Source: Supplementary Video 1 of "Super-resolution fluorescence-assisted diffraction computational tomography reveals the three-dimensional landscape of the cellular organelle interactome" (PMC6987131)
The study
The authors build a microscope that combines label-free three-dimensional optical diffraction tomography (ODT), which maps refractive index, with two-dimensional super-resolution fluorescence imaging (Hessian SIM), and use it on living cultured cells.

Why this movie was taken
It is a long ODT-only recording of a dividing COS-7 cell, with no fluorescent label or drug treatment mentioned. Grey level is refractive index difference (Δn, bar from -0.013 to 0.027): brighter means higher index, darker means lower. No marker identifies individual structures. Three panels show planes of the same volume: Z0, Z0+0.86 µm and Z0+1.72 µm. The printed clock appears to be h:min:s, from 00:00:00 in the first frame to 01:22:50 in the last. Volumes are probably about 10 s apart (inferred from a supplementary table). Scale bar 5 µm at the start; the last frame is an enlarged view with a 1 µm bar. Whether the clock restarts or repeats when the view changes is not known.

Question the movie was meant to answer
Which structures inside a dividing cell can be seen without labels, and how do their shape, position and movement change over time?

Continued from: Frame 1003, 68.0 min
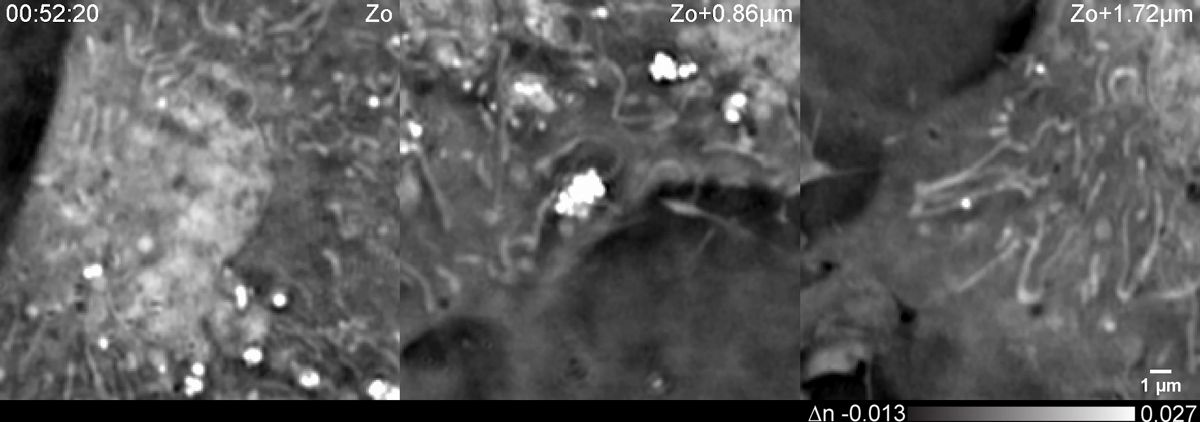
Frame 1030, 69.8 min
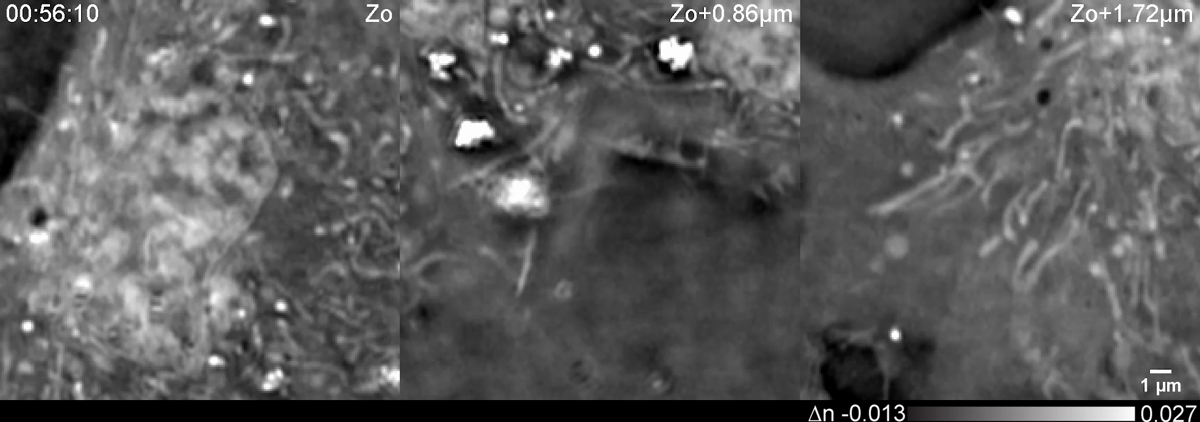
The forming nucleus now acquires a defined surface. Its mottled chromatin keeps loosening, and from about 53:40 a thin, smooth line follows part of its interzone-facing edge, clearest by 54:50-56:10. This is probably the new nuclear envelope, although no envelope protein is marked; a similar thin line rings the interphase nucleus in another recording of the same study. The core's index difference falls further, to roughly 0.010-0.012 by 54-56 min, and the mass reaches about 7-10 µm across. Low-index pockets grow clearer inside, consistent with fluid-rich nucleoplasm opening between decondensing chromosomes.

In the upper plane, mitochondria go from hairpins at 52:50 to mostly straight tubules fanning outward from 54:30, probably along rebuilding microtubules. Smooth, organelle-poor cytoplasm fills much of the gap ahead of them, which fits a respreading lamella.

In the middle plane, mitochondria largely leave the cytoplasm below the largest granule clump, and fine streaks converge near the inward-curving margin by 56:10. Actin cables drawn in by early furrowing are possible, but thin mitochondria could look similar. The clump loses its beaded outline from 54:30, probably by leaving focus rather than fusing.

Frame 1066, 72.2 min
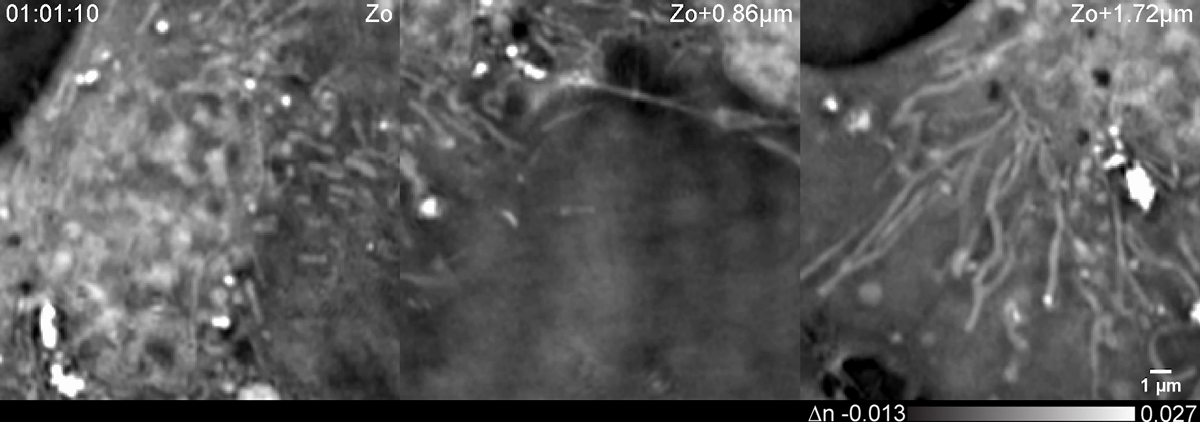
The daughters rebuild an interphase-like interior while the connection between them narrows. In the upper plane, mitochondria grow from scattered tubules into a fan converging beside the nucleus by 59:30; by 01:01:10 some appear to span about 10 µm and reach well into the spreading lamella. This fits plus-end-directed motors pulling them along microtubules from a re-established organising centre. Tubules fusing end to end could add length, but neither is resolved.

In the middle plane, the streak along the inward-curved margin becomes a dense, taut strand from about 58:40. Its near end runs into a blurred dense swelling at the furrow tip, which in the wide view lies at the same place as the probable early midbody in the lowest plane. The strand may therefore belong to the bridge between the daughters, or be its contractile edge, though a long mitochondrion could look alike. A low-index pocket opens behind it by 01:01:10, probably where furrowing clears cytoplasm. The large granule clump blurs at 57:00 and is gone from this plane by 57:50, when a clump at the same place is in focus in the upper plane, so it moved in depth rather than dispersing.

The nucleus's mottling softens, consistent with continuing decondensation.

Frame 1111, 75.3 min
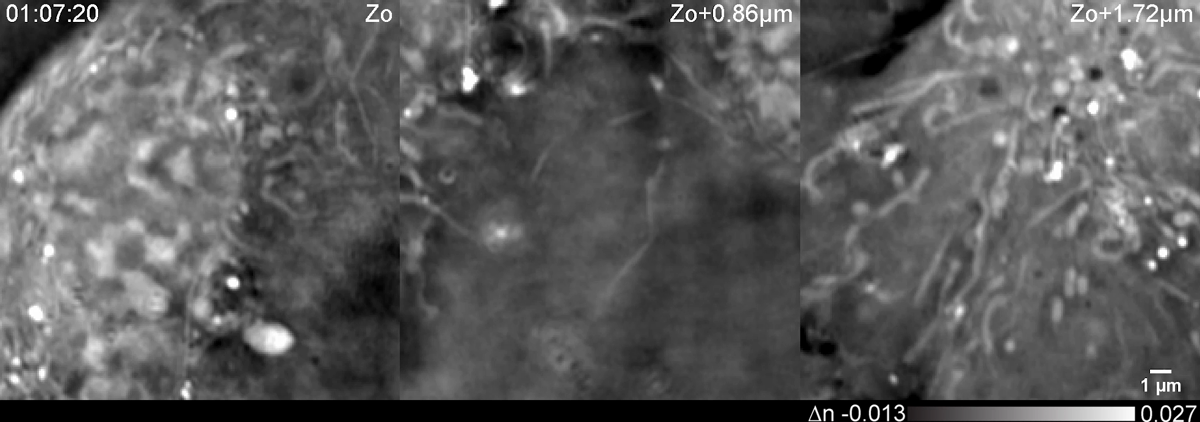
The new nucleus reorganises its interior while the link between daughters is reduced to a probable midbody. Fine mottling coarsens into fewer dense patches separated by wider, more even areas by 01:07:20. Merging nucleolar precursors could explain this, though residual condensed chromatin remains possible. Beside the nucleus, the dense body at the furrow tip is now a smooth oval about 2 µm long, with a thread visible at 01:03:10-01:05:20; it stays whole, so abscission is not shown.

In the middle plane, the strand still starts within about 2 µm of this body and follows the edge of the other daughter's nucleus. It bends, shows a hooked end at 01:04:30 and largely leaves the plane by 01:06:10. The hook argues against a taut actin cable along its whole length; part of the bridge, or a long mitochondrion lying along it, is more likely. A second, separate thin fibre begins to show farther out, in organelle-poor cytoplasm, by 01:07:20.

The upper-plane granule clump disperses into separate beads, supporting clustering over fusion. Mitochondria stay fanned until 01:06:10, then look curlier and less ordered, perhaps partly from a depth shift.

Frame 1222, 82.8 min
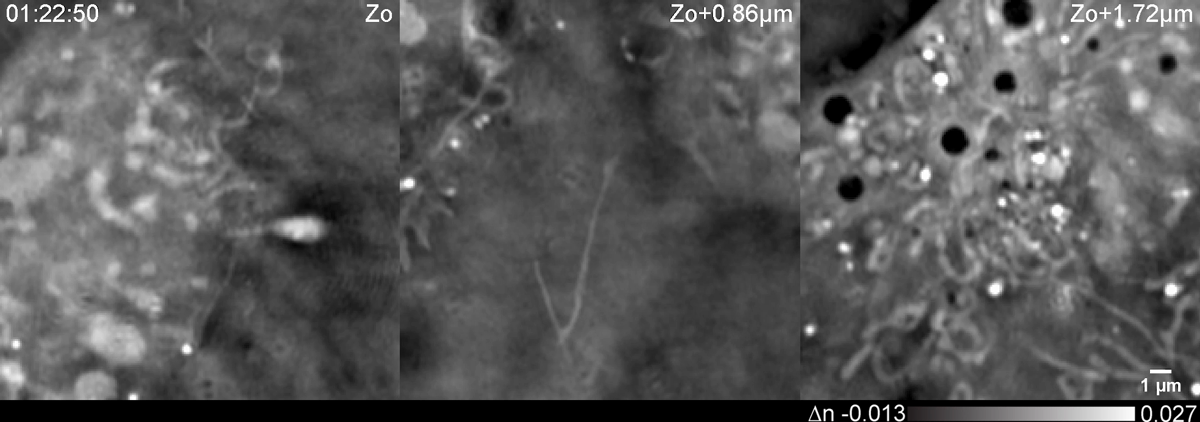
The daughters remain joined through the probable midbody while their interiors settle toward interphase. The body glides about 5 µm along the nuclear edge and slims from an oval to a spindle. A stalk runs from it toward this daughter by 01:15:20, and a faint thread extends from its far side at 01:17:50-01:20:20. This fits respreading daughters pulling on a microtubule-packed bridge. At 01:22:50 the body is intact and still stalked, so the movie ends without visible abscission.

Beside the nucleus, low-index vacuoles gather where the mitochondrial fan converged, and the largest grow from about 1.0 to 1.4 µm. Fluid uptake or fusion could explain this, but no merger is resolved; convergence on one spot suggests minus-end transport toward the organising centre. Mitochondria there change from a straight fan to loops and curls by 01:20:20, perhaps as microtubule tension or motor pulling eases. Nuclear dense bodies become fewer and smoother, favouring maturing nucleoli.

In the middle plane, a thin forked fibre persists in organelle-poor cytoplasm and ends as a sharp V. It lies apart from the earlier strand at the furrow, so it is probably a retraction fibre or membrane tether, though a thin mitochondrion is possible.

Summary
Dividing cells compact their chromosomes so that a spindle can sort them, then rebuild nuclei and split. This COS-7 cell starts in prometaphase (times from the movie's clock), its condensed chromosomes visible because packed DNA and protein raise refractive index. They congress into one oblique plate by about 18 min, presumably pulled by spindle microtubules. Sister chromatids separate near 34:30-34:50, consistent with cohesin cleavage, and form two sets about 13 µm apart by 38:40 and at most 16 µm apart, at 44-46 min. Each set packs into a lobed band by 46-49 min. From about 50 min the band broadens and loses index, and a thin rim, probably a nuclear envelope, appears from 53:40. A dense body, probably the midbody, forms at the furrow tip by about 57 min; a gap opens beside it from about 1:01 and it is still intact at 01:22:50. Mitochondria, first largely kept out of the spindle region, later fan out from the new nuclei and then curl, while low-index vacuoles accumulate. Everything after 40.9 min of movie time replays this division enlarged, each plane showing a different part of the cell.

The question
Partly answered. Chromosomes are the clearest structures: rods at 00:00:00, separating chromatids by 34:50, decondensing nuclei at 54:00. Mitochondrial threads (32:50, 52:20), very bright granules, dimmer spheres, low-index vacuoles, the cell margin and the probable midbody (57:00 to 01:22:50) can also be followed as they move and change shape. Separate dye-labelled recordings of the same study support lipid droplets for the bright granules and lysosomes for the dimmer spheres. Spindle fibres, spindle poles, the nuclear envelope and nucleoli are only suggested by streaks, specks, rims or dense bodies. No marker is present in this cell, so identities rest on shape and index, and three planes cannot always separate movement, fission or fusion from a change in depth. Abscission is not recorded.

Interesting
1. Mitochondria stay largely tubular through mitosis, with long hairpins just before anaphase (32:50), although Drp1-driven mitotic fission is common in other mammalian cells. Fission may be limited in this flat cell. Confidence is moderate, because tubules leave the plane. Test: label mitochondria, image whole volumes and compare Drp1 S616 phosphorylation with rounded cells.

2. Probable lipid droplets gather into clumps as the plate forms. One lasting clump is compact at 32:50 but visibly beaded at 52:20, and later leaves its plane. This suggests docking, perhaps by motor transport or spindle crowding. Confidence is moderate for clustering and low for mechanism. Test: BODIPY staining with dynein inhibition or brief nocodazole.

3. The chromatin band grows from about 4-4.5 µm to roughly 7-10 µm between 49 and 55 min, as its core Δn falls from about 0.016 to 0.011. Sealing of the envelope followed by import could drive this, but so could flattening. Confidence is moderate for swelling and low for cause. Test: integrate dry mass over the full volume alongside an NLS reporter and importin inhibition.

